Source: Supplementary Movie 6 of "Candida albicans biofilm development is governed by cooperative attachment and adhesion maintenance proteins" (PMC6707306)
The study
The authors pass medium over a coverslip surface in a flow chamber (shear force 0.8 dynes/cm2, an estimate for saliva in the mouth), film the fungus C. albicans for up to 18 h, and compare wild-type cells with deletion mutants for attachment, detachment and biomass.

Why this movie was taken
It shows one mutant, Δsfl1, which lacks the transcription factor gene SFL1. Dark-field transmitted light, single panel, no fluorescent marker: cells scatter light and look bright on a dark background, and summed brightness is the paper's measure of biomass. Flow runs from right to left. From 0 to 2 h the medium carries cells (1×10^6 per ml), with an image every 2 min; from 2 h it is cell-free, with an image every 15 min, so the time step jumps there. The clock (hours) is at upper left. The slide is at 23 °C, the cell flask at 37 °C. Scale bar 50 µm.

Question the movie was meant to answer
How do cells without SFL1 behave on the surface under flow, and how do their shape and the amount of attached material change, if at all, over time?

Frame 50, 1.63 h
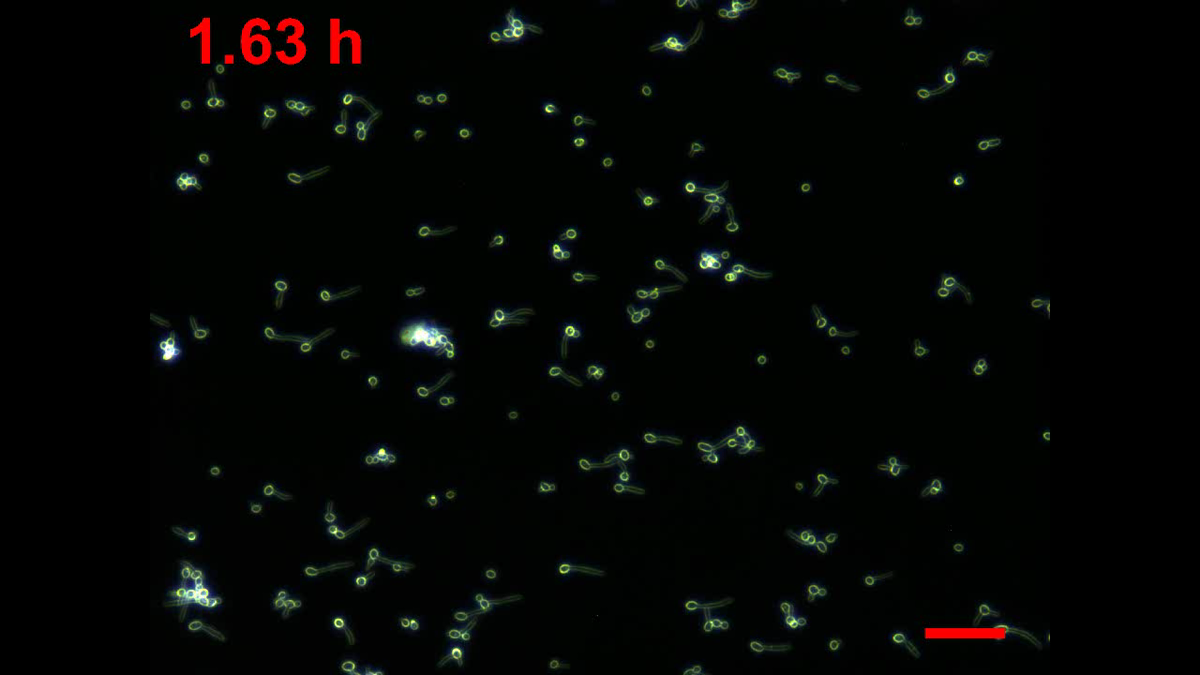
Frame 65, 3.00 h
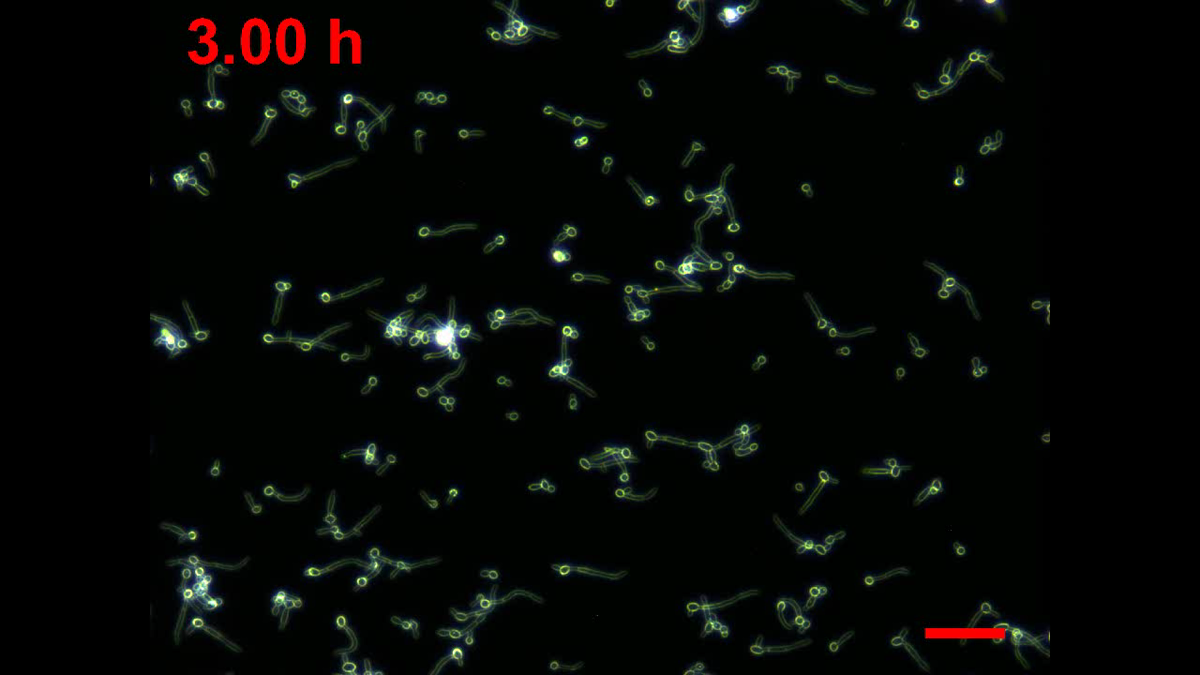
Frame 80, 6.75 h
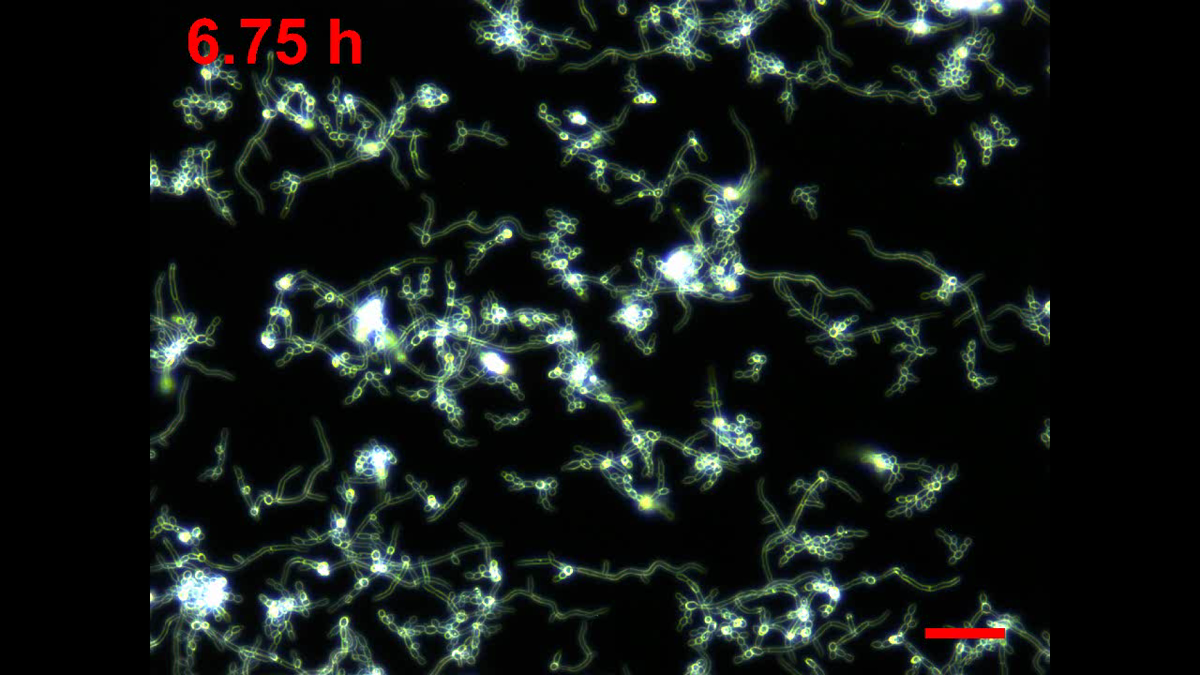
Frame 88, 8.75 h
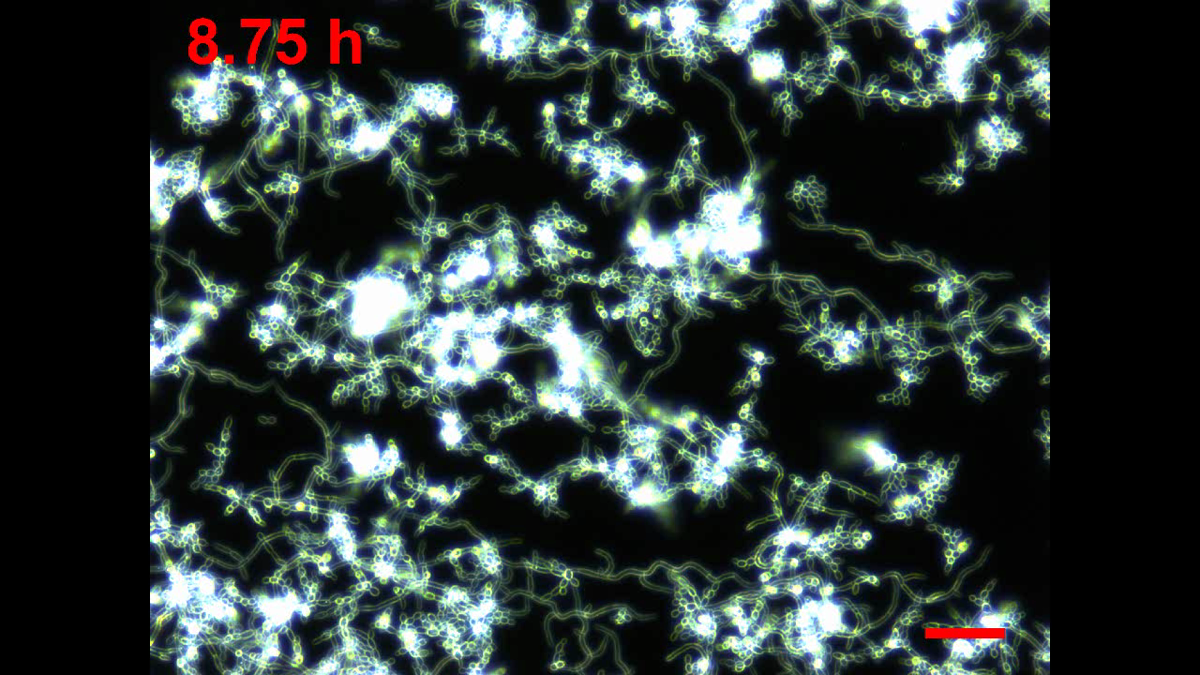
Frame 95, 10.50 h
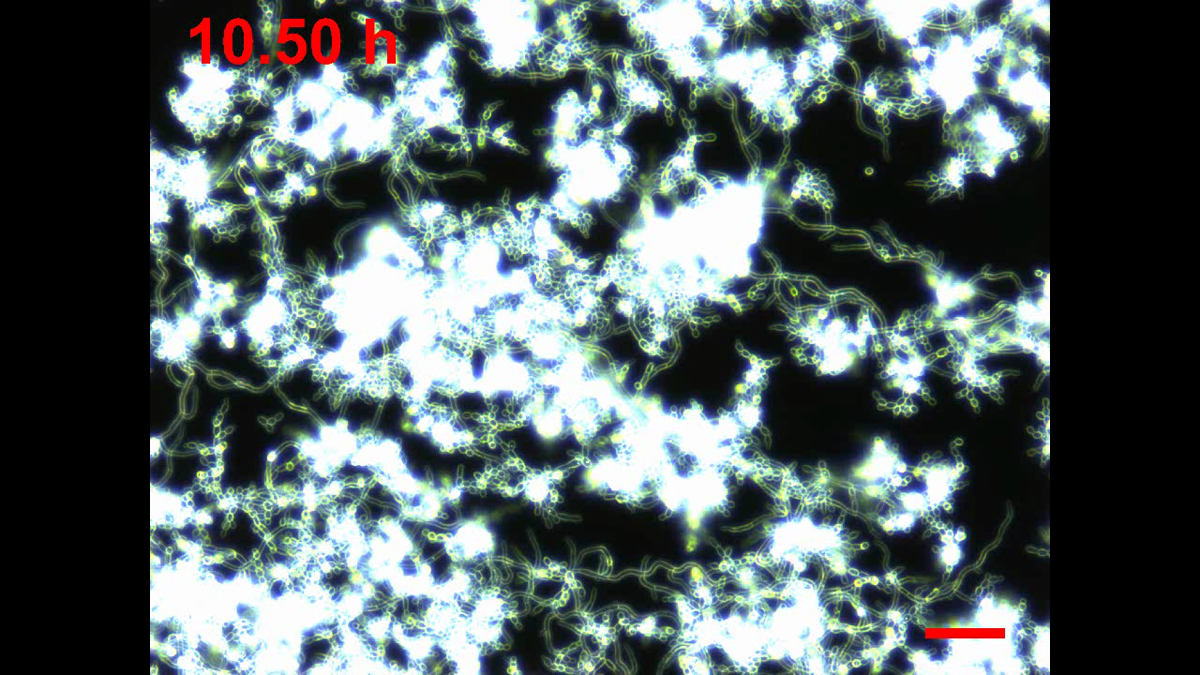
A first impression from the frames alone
A downstream-pointing tube lifts off and appears to seed the streamer that is later lost. Seen: this group has a downstream-pointing filament by about 1.6–2.5 h whose far end goes out of focus by 3–5 h. The spot becomes a bright clump with a blurred downstream tail by 5.75 h, persists past 11 h, and is gone or displaced by 13 h, exposing resolvable cells. Inference: tube direction may set anchorage. A downstream tube can lift free and collect biomass on few attachments, while upstream tubes may be pressed to the glass. That would link an early cell-scale choice to a detachment hours later. One traced case, and the clump could include captured cells.

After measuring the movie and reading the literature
Downstream tube lifts; its clump later tears away
One fungal tube pointing downstream lifted off the glass and a clump grew there that tore away about ten hours later, but across 92 tubes pointing downstream did not predict later loss (7 of 19 against 16 of 73), so the proposed link from tube direction to detachment is not established.

A Candida germ tube can hold a cell to glass or stick out into the flow. The first reader suggested that a downstream tube lifted and led to a loss hours later. The sequence is real in the one case traced. The link to tube direction failed the test I could run.

Seen. At (895,470) two cell bodies carry opposed tubes at 2 h. The downstream tube loses focus from about 2.75-3.25 h; its upstream partner stays sharp. A raised clump follows and lasts past 11 h. Between 12.50 and 12.75 h it vanishes, the largest loss in the movie at 6,586 px. It brightened smoothly, doubling in 1.66 h against 1.79 h for the field, so it was probably not a captured aggregate. By then it had fused with a neighbouring raised colony and both went together, leaving a layer of cells on the glass.

Does direction predict lift? Flow is right to left; Fig. 3's opposite arrow belongs to mirrored panels, and shifted cells move left 26 to 5. Of 92 tubes scored after rotation and shuffling, 3 of 19 downstream tubes lifted and 0 of 73 others (p=0.008). I already knew the target, 16 of 19 did not clearly lift, and Δhog1 gave 1 of 24 against 0 of 60 (p=0.29). A late-arriving Δhog1 group also sent a blurred filament downstream. An automatic sharpness score failed its positive control and did not support the bias.

Does direction predict loss? No significant effect: 7 of 19 downstream tubes and 16 of 73 others lay at loss patches of 400 px or more (p=0.23), and 2 of 19 against 1 of 73 at 2,000 px (p=0.11). Of three lifted tubes, only the target lay in a loss. One re-attached to another clump and one became a clump that stayed in view. An upstream tube's base also became a bright clump. Saturation may hide other losses.

Untested: tube height, anchorage, footing and cause.

The source paper reports averaged growth and detachment, not tube direction or lift. PMC7595616 already shows that adhered germinated cells mostly point tubes against the flow because the tube anchors. The upstream majority here (52 v 19) fits, so a downstream tube may be a sign rather than a cause of weak anchorage. What remains new is small: a few downstream tubes lifting in one movie and one traced loss. Confocal height for every tube, and flow reversal, would test it.

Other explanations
Reverse cause, about 50% for the direction bias: tubes that stick by the tip let the body trail and so point upstream; a downstream tube is then a sign of body-only anchorage. For: mostly upstream tubes here (52 v 19) and in Δhog1 (48 v 24), and the published pattern in PMC7595616. Against: it explains orientation, not lift; my tubes are the isolated ones, not a random sample.
Clump size or merging alone caused the loss, about 70%: raised masses shed whatever their origin. For: no direction effect on loss; the neighbour went too; many losses across the field. Against: the largest loss was at this spot.
Captured aggregate, about 10%: sudden blobs do occur (frame 69), but there is no jump at the target.
Clumps also arise at upstream tubes: at least 1, the base of the tube at (618,489), frame 69. This meets part of the first reader's refutation test.
Focus or display artefact, under 5%: neighbours in the same frames stay sharp.

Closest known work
Nearest: PMC7595616 (opened). Germinated C. albicans adhering under flow mostly point tubes against the flow; the tube anchors, and the pattern is lost in als3Δ. It credits Wilson and Hube with reading the anchor from tube direction. Same: direction reflects anchorage. Left as new: lift of 3 of 19 downstream tubes in one movie, and one traced clump and loss.
PMC11735801 (opened): Bacillus subtilis leaning pillars with downstream streamers in laminar flow; bacteria, over days.
PMC5715965 (opened): same flow system, WT and Δhog1, continuous detachment; no tube direction in passages read.
PMC6707306 (opened): source.

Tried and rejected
Direction against later loss: no significant effect at any of three patch sizes. Haze detector flagged nearly every cell. Automatic sharpness failed its positive control: two of three lifted tubes ranked at the 85th-97th percentile for sharpness at frames 66-70. Its main-movie values, for the record, made downstream tubes slightly sharper than upstream (0.287 v 0.264 at frame 68, p=0.04), against my reading; in Δhog1 they were less sharp at frame 76 (p=0.02). Neither is used. First tube sheet too small, redrawn. Suspected wrong flow direction; mirroring resolves it.

